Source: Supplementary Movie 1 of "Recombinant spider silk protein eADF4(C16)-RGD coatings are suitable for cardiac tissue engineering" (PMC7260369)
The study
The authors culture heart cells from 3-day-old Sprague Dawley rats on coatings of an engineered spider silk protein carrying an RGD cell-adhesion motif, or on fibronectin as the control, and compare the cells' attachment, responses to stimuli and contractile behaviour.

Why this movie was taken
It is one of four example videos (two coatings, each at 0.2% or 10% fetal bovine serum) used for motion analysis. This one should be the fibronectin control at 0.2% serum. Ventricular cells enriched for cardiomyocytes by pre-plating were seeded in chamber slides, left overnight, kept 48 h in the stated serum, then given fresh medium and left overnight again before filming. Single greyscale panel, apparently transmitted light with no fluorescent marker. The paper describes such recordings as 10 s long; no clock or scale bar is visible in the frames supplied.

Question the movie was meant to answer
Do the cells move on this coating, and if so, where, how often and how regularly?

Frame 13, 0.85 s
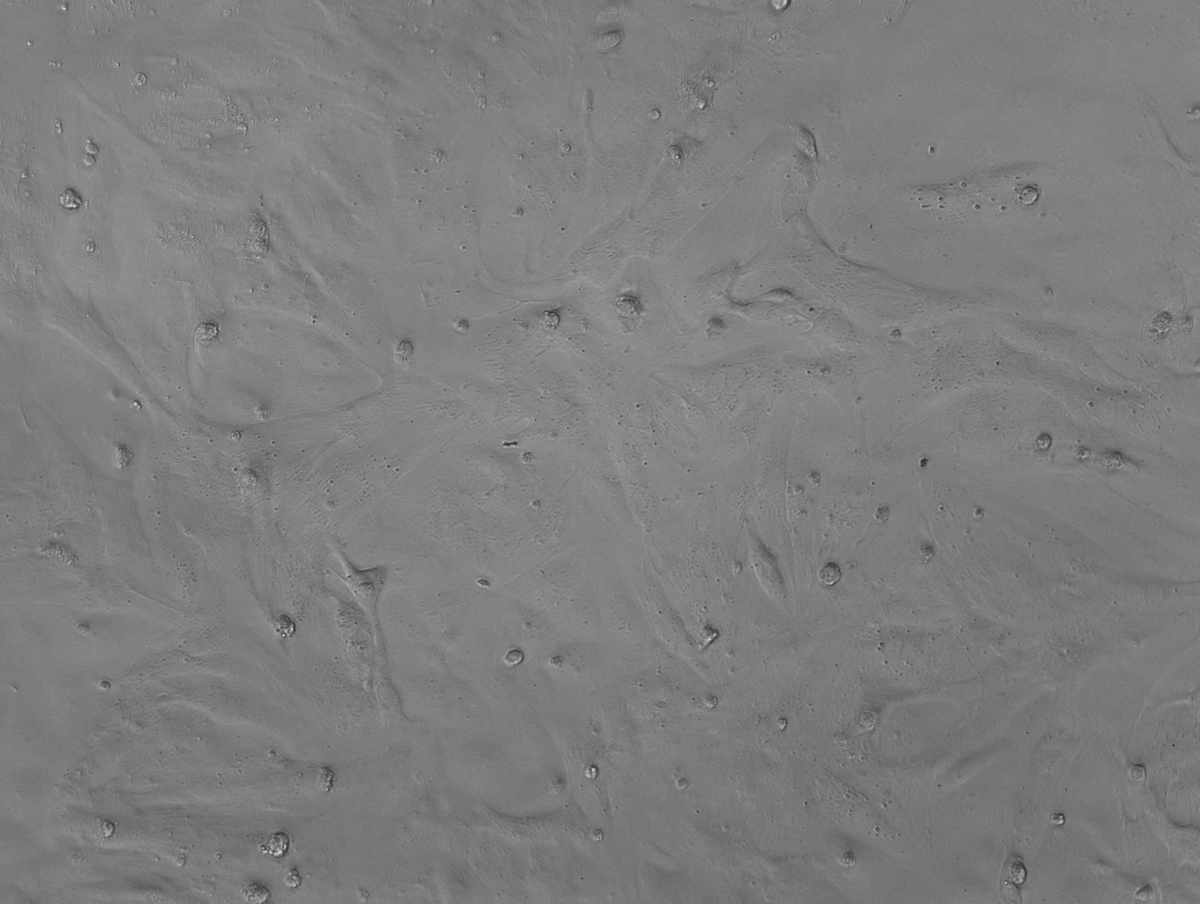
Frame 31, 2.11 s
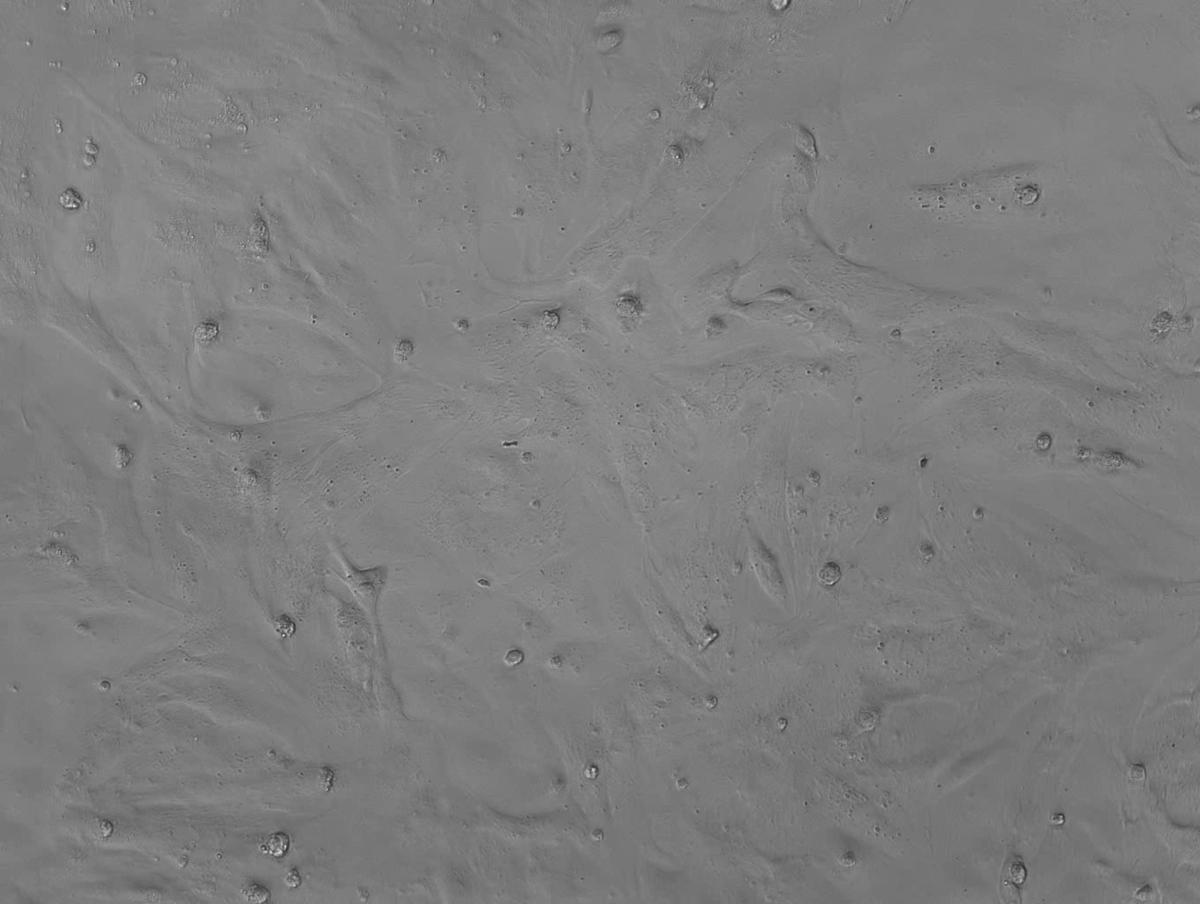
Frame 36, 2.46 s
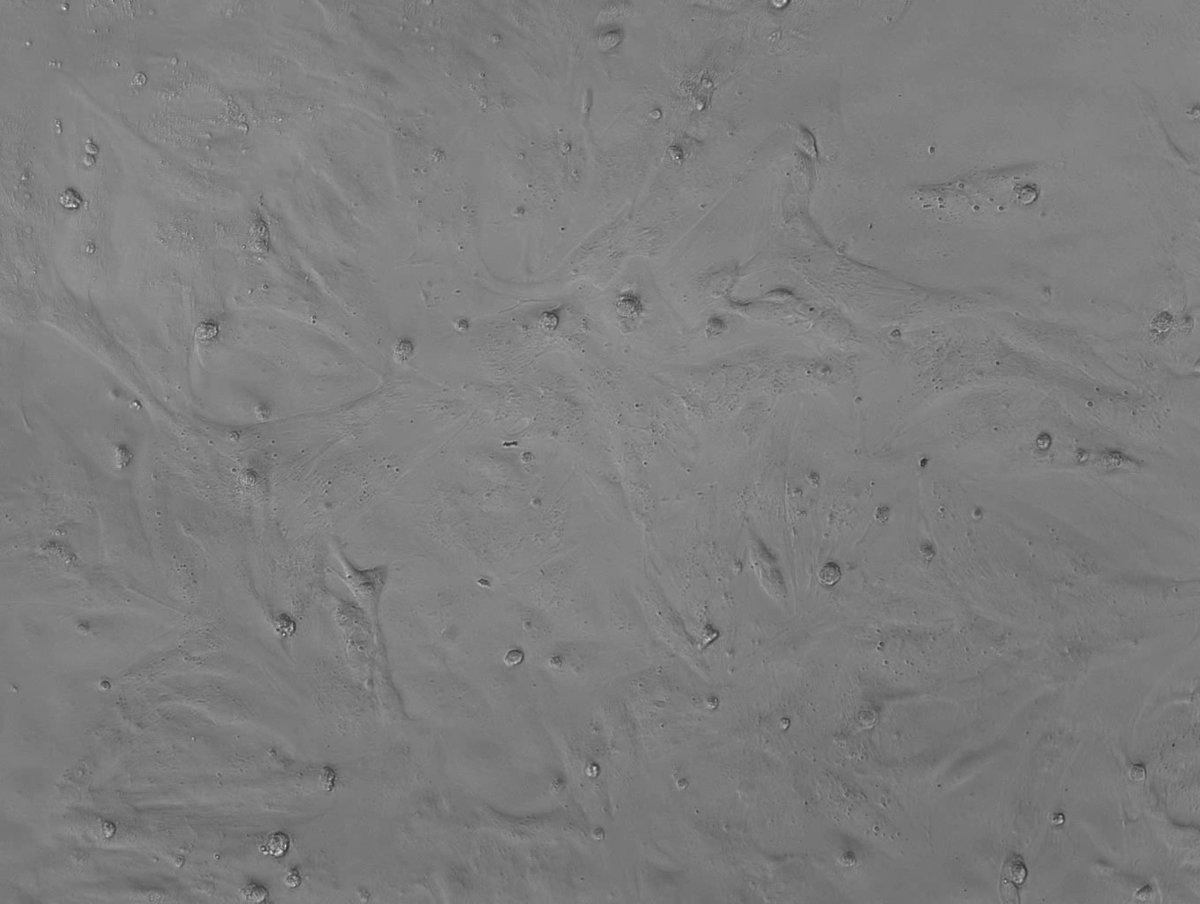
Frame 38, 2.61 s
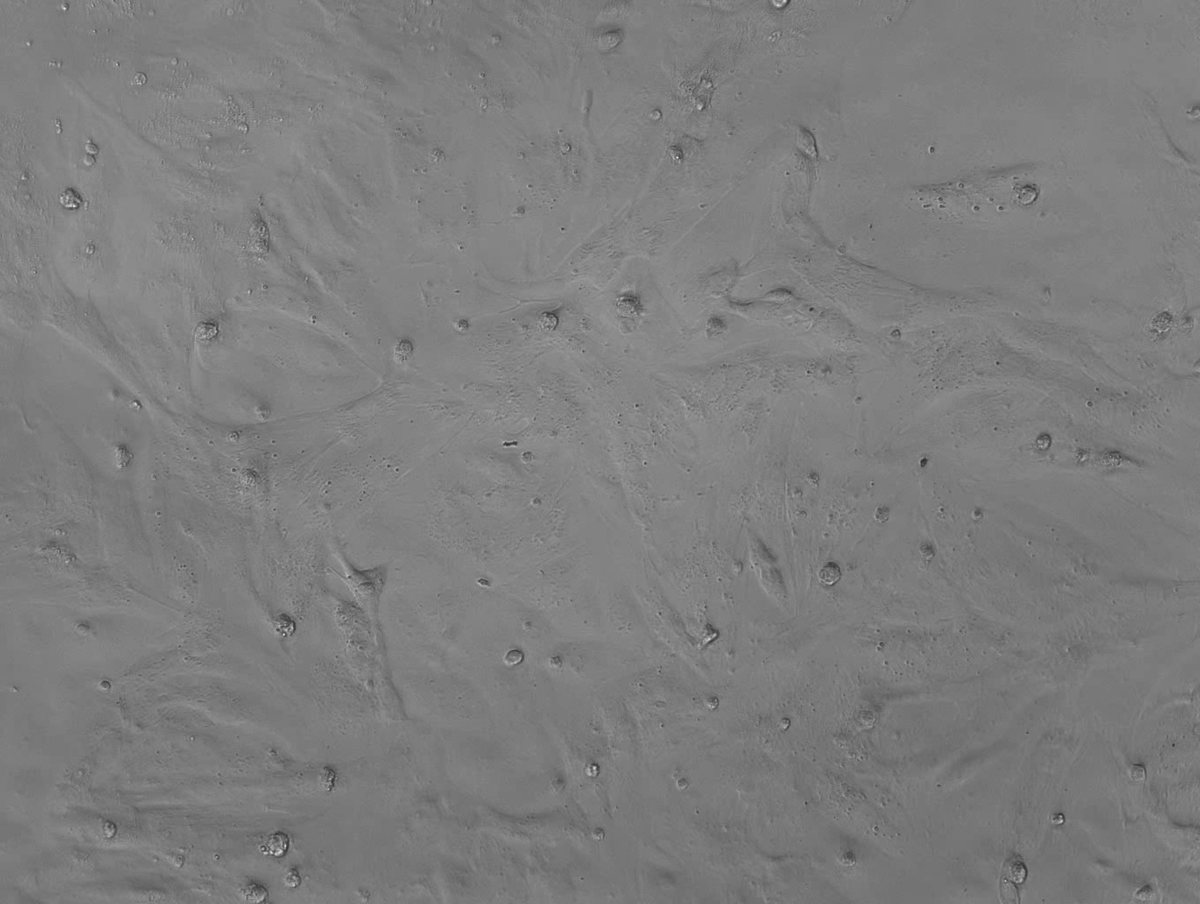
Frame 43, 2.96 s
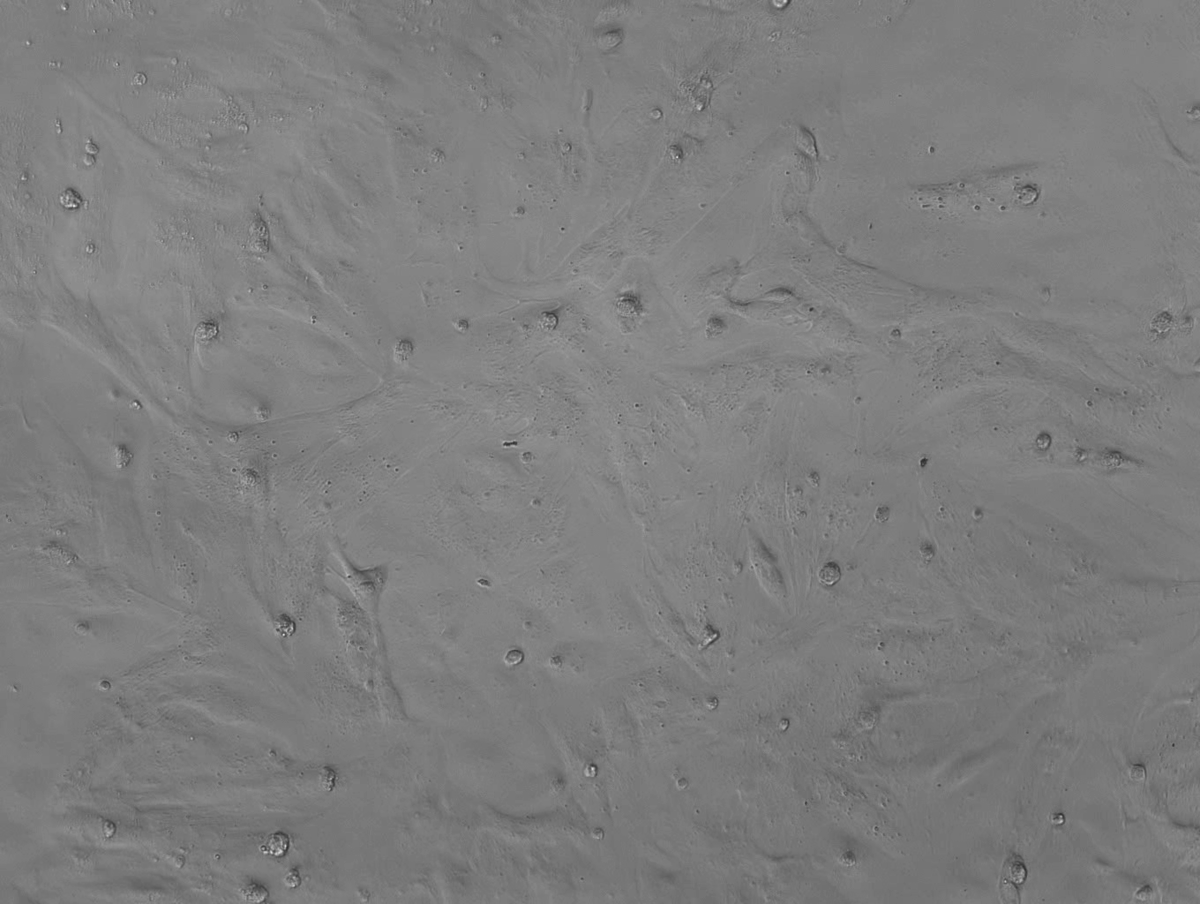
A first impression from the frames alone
One strip of cells twitches alone between field-wide beats, twice in the same direction, without exciting its neighbours. Frames/notes: near frames 13 and 61-62 the small body is drawn toward the granular body by about 0.1% of the field's width and recoils within about 0.3 s, while cells outside the strip stay still. The strip also joins every field-wide beat, so excitation or pull can reach it, yet its own events do not spread. Inference: these could be spontaneous calcium release that stays below threshold, or a small pacemaking group whose current is drained by the larger resting sheet around it (source-sink mismatch). Caution: the crisper, refreshed frames recur about every 12 frames (1, 13, 25, 37, 49, 61...), and both twitches appear at or next to such a frame. The coder could therefore have produced or mistimed the onset. The later recoil, and the absence of similar events at the other refresh frames, argue against a pure coding effect but do not exclude it.

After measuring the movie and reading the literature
A few heart cells twitch alone between beats
In a sheet of cultured newborn-rat heart cells that beats together three times in ten seconds, one short strip of cells also makes two smaller and much briefer pinches by itself; why it does so was not tested.

The cause of these twitches is untested: the file holds neither calcium nor voltage, and no drug was given. What follows is what the motion shows.

This heart-cell sheet contracts together three times in ten seconds. Between those beats one short strip at the lower left contracts alone twice, near frames 12-16 and 61-64. A small body at its left end moves right while another, 80 pixels away, moves left. The distance between them shortens by 2.6 and 2.5 pixels, against about 5.9 pixels in each of the three beats and a resting scatter of 0.2. The solo pinches stay above half height for two frames, the beats for eight. They are thus smaller and much briefer than the same strip's own beats.

They are also nearly confined. Of 64 textured patches around the strip, one moves beyond its resting range in the first event and three in the second, compared with 46 in a beat. The three lie to the right, so a faint pull reaches the large granular body; but that body is not the pole of the pinch, as first described.

Compression does not explain the events. Comparing only refreshed frames, the strip is displaced at frame 13 but not at 25, 73, 109 or 121, and the second event peaks after refreshed frame 61. The exact first onset is uncertain, because frames 8-11 are nearly frozen.

A second site in this movie moves alone twice, and in the silk, low-serum movie one site moves alone four times, in another direction than during its beats. None was detected in the two high-serum movies. The detector finds 13-15 of 20 artificial 1.5-pixel pinches but at most 3 of 20 at 0.8 pixel, so smaller twitches there are not excluded and no serum effect is claimed.

Two causes remain close. Spontaneous calcium release too weak to excite the sheet (about 0.45) fits the small, irregular, scattered events; between-beat calcium waves are known in rat muscle (PMC6062622). Against it, the pinch is fast and brief, without a visible travelling wave. A poorly coupled, self-firing group (about 0.37) fits the fast onset, but should shorten as fully and as long as in a beat. A regular hidden rhythm is contradicted by silence near frame 110.

The source paper shows asynchrony only between clusters on silk and whole-field averages (Fig. 6, Supplementary Fig. 2). Out-of-step local contractions in neonatal rat monolayers were already mapped by video (PMC8886216). This is one more, well-measured example of a known kind.

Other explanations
1. Poorly coupled cell or small group firing by itself (automaticity with failure to capture the sheet, source-sink mismatch): 0.37. For: fast, nearly simultaneous onset; strip activity at frames 12, 35, 61, 86. Against: nothing near 110; shortening only 44% and duration a quarter of a beat, although a full action potential should contract the strip as in a beat.
2. Passive pull by unseen neighbours: 0.08. Against: the centre of the pinch is inside the strip and nearly all neighbours are still. For: 3 faintly moving blocks to the right in event 2.
3. Codec artefact: <0.03 for existence; timing of onset 1 remains uncertain.
4. Stage, focus or flow: <0.02; opposite motions 80 px apart.
5. Non-myocyte or dying cell: about 0.03; the strip shortens fully in 3 of 3 beats.
6. Other cause: remainder.

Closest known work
Nearest: PMC8886216 (opened). Neonatal rat cardiomyocyte monolayers on gelatin/fibronectin, label-free video; Fig. 9 shows small regions whose strong motion peaks usually do not coincide with the global beat. Same: species, preparation, method, local out-of-step contraction. LEFT AS NEW: only that one such unit was measured in both modes, with solo shortening 44% of and a quarter as long as its own beat.
PMC6062622 (opened): asynchronous lower-amplitude calcium waves between beats in rat trabeculae under isoproterenol and caffeine; differs in tissue, drugs, readout.
PMC13351706 (opened): modelling of calcium-wave cells held below threshold by neighbours; plausibility only.
PMC4452796 (opened): neonatal rat monolayers, variable activation sites; no isolated twitches in the passages read.
PMC3338611 (opened): confluent neonatal rat myocytes oscillate together, single cells do not.
Only passages, not whole papers, were read.

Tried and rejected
Other strips considered as the target: (460-550,320) has no event at these frames. Wave along the strip: not resolvable. MOESM3 detections at (728,91) rejected as late relaxation after beats. Weak candidates in the main movie, (75,510), (800,225) and (965,195), are not counted. Fixed rhythm: no event near 110. Link to low serum: not claimed; one movie per condition, different beat rates, detector blind to ~0.8 px pinches in all four movies. First draft said 'half as long'; measured, it is 2 frames against 8.

